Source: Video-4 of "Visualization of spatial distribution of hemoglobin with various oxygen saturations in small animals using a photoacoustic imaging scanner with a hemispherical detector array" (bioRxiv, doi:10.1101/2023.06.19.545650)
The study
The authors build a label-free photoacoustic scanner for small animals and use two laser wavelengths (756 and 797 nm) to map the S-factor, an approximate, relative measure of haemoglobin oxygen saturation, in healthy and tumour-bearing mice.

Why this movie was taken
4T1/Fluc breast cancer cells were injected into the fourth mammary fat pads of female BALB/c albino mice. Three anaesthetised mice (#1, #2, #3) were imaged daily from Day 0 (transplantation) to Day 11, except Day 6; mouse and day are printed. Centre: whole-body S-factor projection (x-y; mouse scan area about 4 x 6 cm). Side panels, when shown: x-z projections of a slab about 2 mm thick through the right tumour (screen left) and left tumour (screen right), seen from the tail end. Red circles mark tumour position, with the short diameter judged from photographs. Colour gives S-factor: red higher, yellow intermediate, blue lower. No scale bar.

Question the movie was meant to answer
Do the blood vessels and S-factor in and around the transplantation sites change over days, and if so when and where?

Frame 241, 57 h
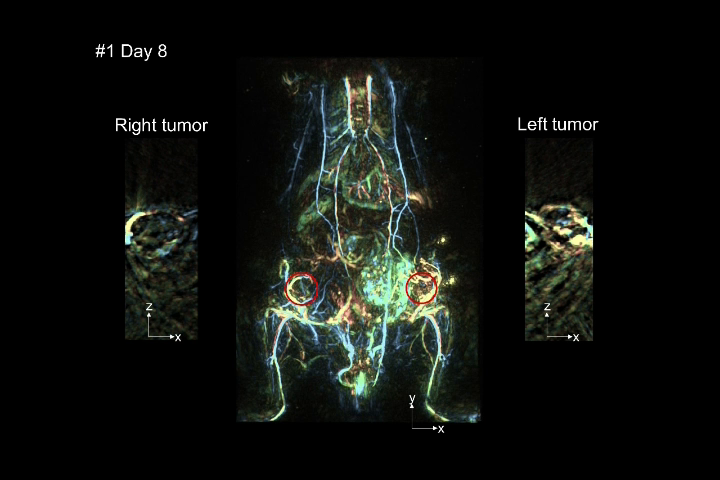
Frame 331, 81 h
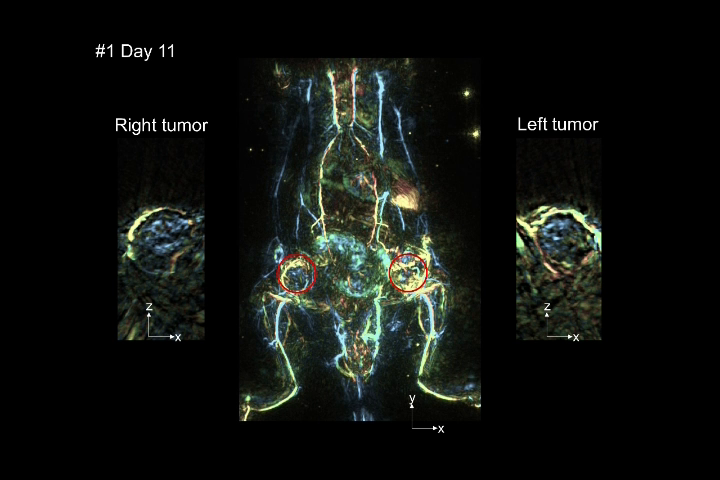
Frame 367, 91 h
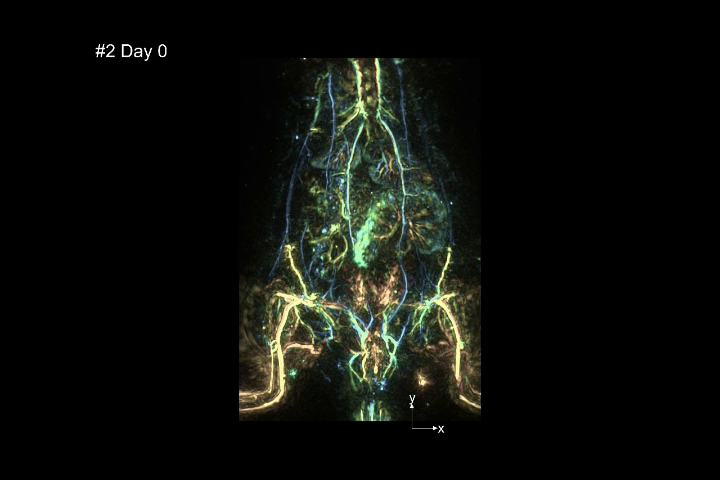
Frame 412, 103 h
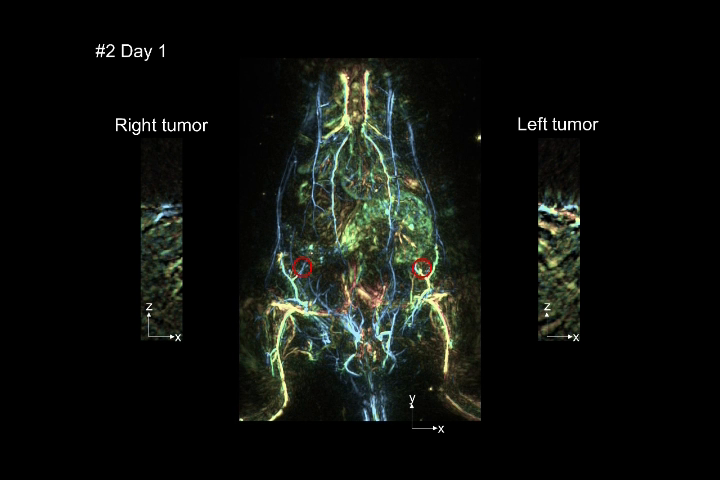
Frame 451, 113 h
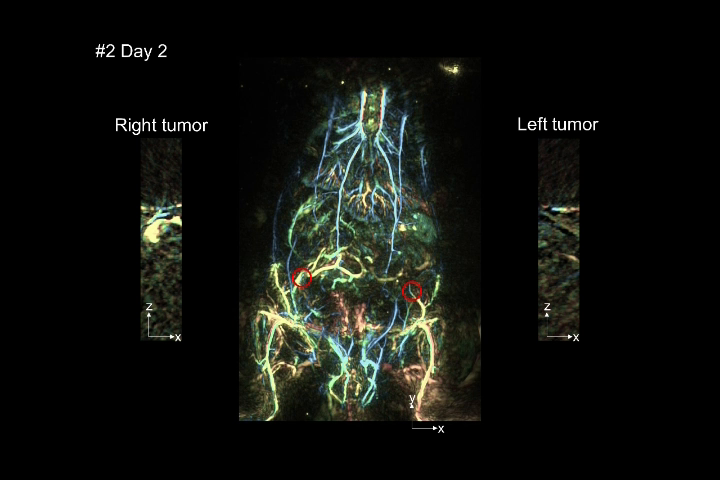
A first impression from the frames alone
Oxygen-poor cores gain haemoglobin signal as well as reading lower. Frames: mouse #1's right interior is comparatively dark on Days 7-8, then gains dense low-S-factor spots on Days 9-11. Mouse #3's cores go from sparse or mixed on Day 8 to densely low on Days 10-11. Knowledge: extraction alone lowers the oxygenation of blood already present and should not fill a signal-poor region. Inference: the cores probably acquire more detectable blood through late ingrowth, widened sinusoids, pooling or haemorrhage. That makes the core a change in blood content as well as in oxygen use, which the rim-versus-core account in the notes does not explain.

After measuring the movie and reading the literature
Blood signal clearly rises in one tumour core
In all six mouse breast tumours filmed, the core turned to low-oxygen colours by Day 11, but the blood signal itself rose robustly in only one of the six and did not rise in the mouse the first reader named as a main example.

What could not be tested comes first. The movie gives no raw 797 nm volumes, no fluence correction and no histology, so whether the cores hold more haemoglobin, and why, is unknown. What can be measured is displayed colour and brightness.

Colour changes in 6 of 6 nodules: the core is 1-46% blue pixels on Days 7-8 and 83-97% on Day 11. The authors plot this fall for the three right tumours (Fig. 7), and their S10 legend calls the early centre signal 'thin and minute'. The qualitative observation is therefore theirs.

Brightness should follow 797 nm. The group's earlier paper says so, and registering the healthy mouse's 797 nm view to its S-factor view shows brightness nearly independent of hue, slightly lower for blue. The first reader was right that extraction alone should not brighten these images.

Does the core brighten? Robustly in 1 of 6. #1R goes from 58 and 49 on Days 7-8 to 59, 81 and 78 on Days 9-11; over all central box placements the ratio is 1.38 (5-95% 1.10-1.62). Display gain does not explain it: water noise falls and the whole-body median is steady. Against it, Day 9 is no higher than Day 7, and the excess over Days 4-5 is 1.19. With five scans no statistical test can settle a single nodule.

Mouse #2 rises about 1.4-fold in hand-placed boxes, but the all-placement ratios are 1.01 and 0.96, and both nodules dim on Day 11. Mouse #3, a named example, does not rise: 0.92 and 1.00 by hand, 0.97 and 0.78 over all placements. #1L is not properly scorable and falls. Rim leakage could hide a gain in small early cores, though the darkest boxes in mouse #3 also give 1.00 and 0.83.

The claim therefore narrows. Oxygen loss in already visible blood fits all six nodules; a rise in detectable blood is added in #1R and possibly mouse #2. Ingrowth, widening, pooling, haemorrhage, altered light, coarser vessels and a different slab all remain open for #1R.

The nearest opened paper follows KPL-4 tumours, whose blood volume rises and then declines; MCF-7 and MDA-MB-231 tumours keep total haemoglobin steady. What remains new is small: in 4T1 cores the same S-factor fall occurs with a brightness gain in one nodule and without it in two. S9, opened last, is too small to add to this.

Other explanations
1. Display gain changes between days. Against: whole-body median steady, water noise falling, deep tissue not brighter in #1R. 0.05.

2. Brightness carries 756 nm, so deoxygenation alone brightens the core. Against: checks. Calibrated in one healthy mouse, not in this movie. 0.07.

3. Local light delivery changes as the nodule bulges or its skin and rim change. Against: #1R core depth looks unchanged (by eye). No fluence correction. Untested; 0.2.

4. Visibility rather than amount: a band-limited 5.28 MHz array sees coarser or clumped vessels better. For: speckle half-width in x, #1R 2.5, 2.7 then 2.8, 2.9, 2.9 px; #2R 1.6, 2.2 then 2.7, 2.9, 3.3 px. Against: no consistent trend in #2L (2.2, 3.7 then 3.0, 2.7, 3.1) or #3L (2.4, 2.7 then 2.5, 3.6, 2.8); changes near resolution. Untested; 0.25.

5. Rim leakage into small early cores hides a gain in mice #1L, #2 and #3. For: the rule-placed early boxes include rim. Against: even the darkest boxes give 1.00 in #3R and 0.83 in #3L. 0.25 for mouse #3, about 0.4 for mouse #2.

6. A new 2 mm slab and position each day: one scan a day, so slab choice could produce a 1.4-fold change in one nodule. Untested; 0.2 for #1R.

7. Haemorrhage or pooling versus perfused vessels in #1R: cannot be separated.

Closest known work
Nearest opened: PMC8315054 (opened at passages), KPL-4 tumours by eMSOT. Same: 800 nm total haemoglobin and oxygenation followed in one model; untreated tumours show a rising, then declining blood volume; less responsive hypoxic cores. Differs: whole tumour over weeks, with histology; necrotic cores without haemorrhage; no daily core amplitude.

PMC5931091 (opened at passages), MCF-7 and MDA-MB-231. Same: rim/core total haemoglobin and oxygenation. Differs: THb unchanged during growth; MCF-7 core THb lower. Speaks against a general core gain.

PMC6175891 (opened at passages): display rule, hue = S-factor, intensity = 797 nm. PMC6396844 (opened at passages): 797 nm-weighted S-factor display. PMC9143017 (opened at passages): 4T1 haemoglobin and SO2 by spectroscopy, no core imaging.

Abstract openings only: PMC9359720, PMC12214539, PMC4993476. Wilson 2014 and Bar-Zion 2016 seen only as references.

Left as new: one 4T1 core (#1R) whose displayed blood signal rises as its S-factor falls, beside two (#3R, #3L) where S-factor falls without such a rise.

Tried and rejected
Mouse #2 gain (about 1.4 by hand) failed rule-placed and all-placement tests; downgraded. Top view inside the circles: blue fraction is higher on Day 11 than Day 8 in 6 of 6, with reversals on the way (#1L Days 8-9; #2L after Day 10; #3L slightly after Day 10), but rim vessels dominate, so it does not test amplitude. Core/deep ratio: unstable because deep vessels enter the reference. Systemic desaturation: upper-body vessel blue fraction varies, and is higher late in mouse #3 (0.10, 0.16 on Days 7, 8; 0.16, 0.26, 0.24 on Days 9-11); too small to match the core change but it may contribute. Days 0-5 boxes: filled by skin and mammary vessels, not comparable.

